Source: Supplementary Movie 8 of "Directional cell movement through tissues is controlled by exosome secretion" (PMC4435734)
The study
The authors study how secretion of exosomes, small vesicles released when multivesicular late endosomes fuse with the plasma membrane, relates to the movement of cancer cells in chick embryo tissue and in culture.

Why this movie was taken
It follows exosome secretion and adhesions together in a live HT1080 human fibrosarcoma cell, filmed while actively spreading on a glass-bottom dish coated with fibronectin (1 µg/ml). The cell transiently expresses pHLuorin-CD63 (green), an exosome-marker protein carrying a pH-sensitive GFP that is quenched inside acidic late endosomes and bright at the neutral pH outside the cell, and mCherry-paxillin (red), which marks adhesions. TIRF microscopy, 100x lens, so only the region near the glass is seen. Left: whole cell with a white box; right: the boxed area magnified, with white arrows added by the authors. One image every 30 s, stated as 45 min (91 frames); this file has 81 frames. No clock or scale bar is visible in the first and last frames.

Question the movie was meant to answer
How do the green CD63 signal and the red paxillin signal relate to each other in place and time?

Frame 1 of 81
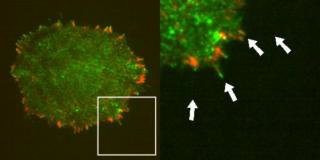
This HT1080 fibrosarcoma cell is spreading on fibronectin, gripping it through integrins while actin polymerisation pushes the membrane outward. Paxillin, a scaffold recruited to clustered integrins, marks where that grip is established. CD63 sits mainly in multivesicular late endosomes, where acidity quenches its pHluorin tag. When an endosome fuses with the plasma membrane, the tag meets neutral pH and lights up, on released exosomes and on CD63 left in the membrane, which this signal alone cannot tell apart. The experiment asks whether CD63 exposure comes before, accompanies or follows adhesion assembly. Exosomes can carry matrix proteins such as fibronectin, so secretion could plausibly help seed adhesions.

The cell is already well attached and roughly round, with paxillin adhesions ringing its margin, many elongated and pointing radially, as expected where contractile actin pulls on them. Neutral-exposed CD63 is spread across the ventral surface as diffuse signal and puncta. In the magnified region, a strong CD63 patch lies just inside a paxillin-rich adhesion, probably a site of recent or repeated fusion, and a thin projection carries CD63 at its tip with little paxillin there. Two arrows mark still-bare substrate, presumably where the cell will extend. One frame shows proximity, but not order.

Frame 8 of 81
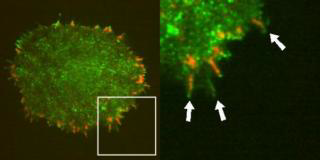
The cell is probing new fibronectin with thin, filopodium-like projections and converting them into adhesions, and CD63 comes first wherever the start of the contact can be seen. The projection that carried CD63 at its tip in the first frame already held a trace of paxillin, so its order is unknown; paxillin filled its shaft within about a minute, and it is now a firm radial adhesion still tipped with CD63. Beside it, faint CD63 threads and puncta reached bare substrate, one became a second CD63-tipped projection, and paxillin then filled its shaft over roughly the next 1 to 1.5 min. The arrowed projection farther along the margin followed the same order, and the newest one, between the first two, still shows CD63 with little paxillin.

Integrins engaging fibronectin along each shaft probably recruit paxillin, and exosomes deposited there could assist. But CD63 already in the plasma membrane would also arrive with any projection touching the glass, before paxillin. I see no distinct fusion flash at these tips, so the order fits secretion but does not prove it.

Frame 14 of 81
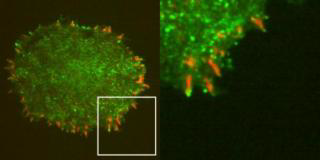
The cell turned its newest probe into an adhesion, again with CD63 ahead of paxillin. The faint CD63 thread brightened at its tip within 30 s, paxillin lined its shaft by about 1 min, and the adhesion then thickened. The adhesion farther along the margin also enlarged, becoming CD63-tipped midway through. Between these anchors, faintly CD63-labelled membrane has entered part of the notch, so the cell is probably testing that gap with thin, actin-driven membrane; no paxillin holds it there yet.

In the last 30 s, CD63 brightened sharply at the tip of the second projection's adhesion, the one that began as threads and puncta, and a punctum appeared beside the newest one. These are better candidates for local fusion than the earlier gradual tip signals, but membrane pressing closer to the glass could do the same. They also arrived after paxillin, so if they are secretion, exosomes may be delivered to established adhesions as well as ahead of new ones. Deeper under the cell, a compact CD63 patch that had been brightening peaked 30 s into this interval and lost much of its excess within the next 30 s, perhaps by dispersal after fusion or by re-internalisation.

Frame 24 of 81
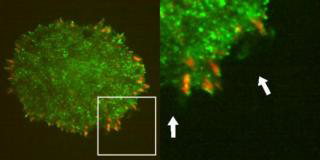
Over these 5 min the cell mostly held its anchors and tested the gaps between them, and it is now sending out new membrane. The faint CD63-bearing membrane in the notch withdrew within about 1.5 min, and another faint veil beside the far adhesion also came and went. Late in the interval two CD63 threads at and beside the second projection's adhesion were gone 30 s later. None of these acquired visible paxillin, and protrusions that fail to adhere commonly retract.

One small probe did take hold: a CD63 punctum appeared beside the newest adhesion, then weak paxillin built up behind it over a few minutes, again CD63 first. The sharp CD63 spot on the second projection's adhesion faded within about 1 min, while the adhesion persisted, so its survival did not depend on that burst lasting.

Now faint, paxillin-free CD63 veils extend into the notch, past the far adhesion and ahead of the second projection's adhesion. Their diffuse, sheet-like form suggests CD63 carried in thin lamellipodial membrane rather than discrete fusion, though deposited exosomes cannot be excluded.

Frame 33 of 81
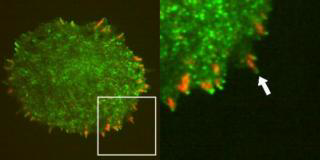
The cell built two new adhesions beyond its old margin, again with CD63 leading paxillin. Ahead of the second projection's adhesion, the faint veil gave way within 30 s to a discrete CD63 punctum. Paxillin was just visible behind it by about 1 min and clear by 1.5 min. The notch veil, by contrast, withdrew within 30 s. About 1.5 min after that, thin CD63 threads crossed the same gap; paxillin was faint along them 30 s later and clear by 1 min, growing into a forked, CD63-tipped adhesion with faint membrane now spread behind it.

The isolated punctum is a better candidate for deposited exosomes than the veils were: it appeared about as bright as CD63 under the cell body, while the threads were about half as bright and look more like filopodial membrane. The shared order still does not prove secretion.

CD63 also flared briefly at the far adhesion and brightened beside the central cluster, both after paxillin was present. Meanwhile, two adhesions set back from the edge lost paxillin, probably disassembling as anchorage shifts outward.

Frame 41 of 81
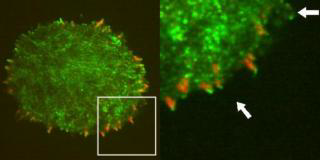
The cell has now extended stable membrane into the notch, where two earlier attempts withdrew. The difference is the forked adhesion: once it was anchored, CD63-bearing membrane spread between it and the central cluster within about 1.5 min and stayed, so the edge now runs as a shallow arc between them. Adhesions probably stabilise the advance by resisting retrograde actin flow, though one gap cannot prove cause. A CD63 punctum also sharpened at the forked adhesion's tip, after paxillin was already there.

Past the far adhesion, faint CD63 on bare substrate vanished within about 1 min. Later a thin, curved CD63 rim appeared well outside the margin, and within 30 s CD63 puncta and faint membrane occupied the area behind it, still without clear paxillin. That arc looks like a lamellipodial edge touching down before the membrane behind it settles, so here the CD63 lead probably includes plasma membrane arriving, not only exosome release.

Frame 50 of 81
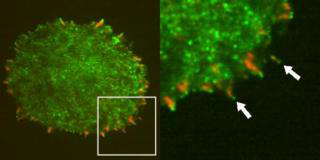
The cell has turned three newly touched sites into adhesions, each showing CD63 before clear paxillin. Past the far adhesion, the area behind the curved rim gained paxillin within about 1 min and now holds a strong, CD63-edged adhesion, so that touchdown was productive. The older far adhesion behind it has lost some of its paxillin, probably disassembling as anchorage moves outward.

Beside the central cluster, a faint CD63 veil collapsed within 30 s to a beaded thread. Paxillin was evident about 1.5 min later and strengthened into a CD63-tipped adhesion. Ahead of the forked adhesion the cell needed two attempts: a veil left a weak CD63 punctum on bare substrate that was gone 30 s later, and after another 30 s a new CD63 streak touched down nearby. Paxillin joined this second contact about 1.5 min after it appeared.

That last site looks detached from the margin, but paxillin is cytoplasmic, so a shaft lifted above the TIRF field probably connects it. The failed first contact argues against a lasting exosome deposit there seeding the adhesion. The streak that succeeded was dim, like thin membrane, so a filopodium is at least as likely as freshly released exosomes.

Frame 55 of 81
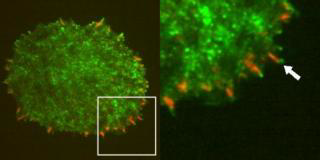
The cell is consolidating its two newest footholds and spreading membrane up to them. At the outlying site ahead of the forked adhesion, CD63 sharpened at the tip within 1 min as paxillin strengthened behind it, leaving a thick, CD63-tipped adhesion. Membrane now reaches its base, which supports the earlier inference that it was always part of the cell. A CD63-bearing rim briefly bridged its tip and the forked adhesion, then was gone 30 s later, so these neighbouring anchors did not guarantee a stable advance. Beside the outlying adhesion, another CD63-tipped probe is forming.

The adhesion beside the central cluster became compact and lost much of its tip CD63 while keeping paxillin, so strong local CD63 is not needed to maintain it. A bright CD63 punctum flashed at the central cluster and largely faded within 30 s. It could be fusion followed by dispersal, but it came after paxillin. Farther inward, a paxillin patch faded, probably by disassembly, while a faint CD63 veil newly extends past the edge.

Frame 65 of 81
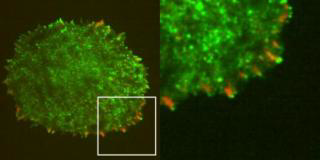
The cell is filling in its margin between footholds while dismantling some older ones. The faint veil past the edge withdrew within about 1 min without gaining paxillin. Membrane did spread beside the arrowed adhesion, joining it to its neighbours in a smoother edge. On one side, a CD63-tipped projection shows faint paxillin after about 2.5 min and a small, clear adhesion by 5 min, keeping the CD63-first order but more slowly than before.

At established adhesions the order reverses. The compact adhesion regained CD63 at its tip over about 3 min, and the arrowed adhesion ends with an intense CD63 punctum confined to its outer tip. That is a good candidate for local fusion or concentrated exosomes, though folded or closely pressed membrane could mimic it. The large adhesion beside the arrowed one lost much of its paxillin while CD63 lingered at its tip, and a smaller adhesion farther along nearly disappeared. Persistent CD63 exposure therefore does not guarantee adhesion survival, probably because turnover also depends on tension and signalling inside the cell.

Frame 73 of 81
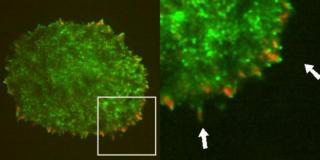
After holding its margin nearly still for about 2 min, the cell has sent a new probe onto bare fibronectin and begun turning it into an adhesion. Separate CD63 puncta appeared first beyond the edge. About 1 min later they had been replaced by a thin shaft with weak paxillin, which strengthened over the next 30 s. The beaded onset resembles deposited exosomes, but a filopodium touching the glass at only a few points would look the same. Faint CD63 veils also reached into neighbouring gaps, and within 30 s one had vanished and another had shrunk back, neither with clear paxillin. The second newly arrowed site is still bare.

The intense CD63 punctum on the older, outer adhesion did not simply fade: it dropped, flared again 1.5 min after its earlier peak, was gone 30 s later, and partly returned once more, all while paxillin persisted. So this tip is revisited by short CD63 bursts, again separating adhesion maintenance from strong CD63 exposure. Repeated fusion could do this, but the clearest burst coincided with one at the neighbouring adhesion, which also fits a shared fluctuation of the membrane edge against the glass. Deeper under the cell, a compact CD63 patch brightened, then gave way within 30 s to a broader arc. That could be fusion followed by spreading, away from obvious adhesions, though shifting membrane contact is also possible.

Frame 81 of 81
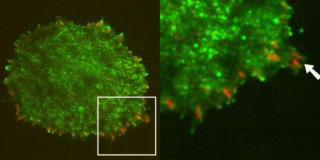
The cell has now turned the second long-bare arrowed site into an adhesion, again with CD63 ahead of paxillin. A faint CD63 veil reached it first and developed streaks within 30 s. Weak paxillin appeared after another 30 s and was clear 1 min later, with membrane now filling back to the older adhesion. The sheet-like onset, without a distinct flash, makes arriving lamellipodial membrane the likelier source of this CD63 lead, although exosomes could be deposited under it.

The earlier probe matured into a thick adhesion, and a paxillin-free CD63 thread now extends beyond it, probably the next attempt. A CD63 punctum also lies apart from the margin, either released exosomes or a filopodial contact.

Across the movie, CD63 repeatedly preceded paxillin at new adhesions, usually by about 0.5 to 2 min, but several CD63 contacts failed and mature adhesions outlasted their tip signal. That fits secretion assisting assembly, but does not show it is required.

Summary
This HT1080 cell spreads by testing fibronectin with thin membrane, anchoring some contacts through integrin adhesions, and filling membrane in between them. Paxillin marks the adhesions; pHLuorin-CD63 reports CD63 exposed to neutral pH, either on secreted exosomes or in the plasma membrane. Times assume 30 s per frame.

By 3.5 min, CD63-tipped projections had gained paxillin along their shafts. At 6.5–11.5 min, membrane in the notch withdrew without visible adhesion. By 16 min a forked adhesion had formed there, and by 20 min membrane had spread stably behind it. Between 20 and 27 min the cell anchored further outlying sites, and adhesions farther back lost paxillin. From 27 to 32 min it filled its margin between footholds. By 40 min it had built two more outer adhesions, each after CD63 arrived. The cell stayed roughly round, but its footprint grew by about a quarter, mostly along one part of its margin that includes the magnified region. CD63 signal under the cell body also rose by about a fifth over the first 20 min and then levelled off, while paxillin signal there did not rise. Net exposure of CD63 may therefore outpace its retrieval early on, although closer membrane contact cannot be excluded.

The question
The movie answers partly. In time, CD63 preceded paxillin by about 1–1.5 min at all nine new contacts whose onset could be timed, after allowing for signal spill between channels; small side probes were slower. The authors' group describes this lead as endosome fusion preceding adhesion formation by 1–2 min [PMC7190671]. In space, CD63 typically capped the outer tip while paxillin lay behind it, with limited overlap (frames 41 and 65). The relationship is not fixed: some CD63 contacts withdrew without paxillin (14–24, 45–46), CD63 also brightened at adhesions already present (55–65), and paxillin outlasted tip CD63 (65–73).

Plasma membrane arriving with protrusions could produce the same lead. In a companion movie, flat new protrusions carry CD63 at about half the cell-body level, without enrichment. Most veils and first threads here fall near that level, so they need no secretion; two contacts, at 1.5 and 12 min, began as bright as the body signal or brighter and are better candidates. Another companion movie supports a causal role more directly: in its Rab27a-depleted cell, two adhesions took about 8 and 10 min to reach peak paxillin, against 5 min for the control adhesion. Secretion at these particular tips, and causation within this cell, are still not shown.

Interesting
First, discrete CD63 threads and puncta seemed to become adhesions more often than diffuse veils, though some veils succeeded and some puncta vanished. Filopodial contacts or concentrated exosomes may be better seeds. Confidence is low to moderate; score every contact blind, with a neutral plasma-membrane marker and an actin probe.

Second, CD63 returned repeatedly to the outer tips of mature adhesions; at one it flared for about one frame near 32, 33.5 and 35 min while paxillin stayed. Endosome fusion may be targeted there: post-Golgi exocytosis is known to concentrate beside focal adhesions, with microtubules involved [PMC6605799], and a companion movie shows CD63 vesicles at adhesions. Or membrane may simply press closer to the glass, as neighbouring tips sometimes brighten together. The pattern is fairly clear, the cause uncertain. Faster TIRF with a pH-insensitive tag on the same CD63 would separate fusion from contact, and microtubule disruption would test targeting.

Third, CD63 puncta lay beyond the margin, including one at 40 min. They could be deposited exosomes left for later advance, or tips of filopodia. In related HT1080 work, CD63 puncta left behind migrating cells lacked a plasma-membrane marker, extracellular CD63 fell after Rab27a depletion, and cells advanced toward and over deposits [PMC7190671]. Whether that holds for puncta ahead of a spreading edge is open, and confidence here is low. A membrane dye plus correlative electron microscopy on this edge would distinguish the two.

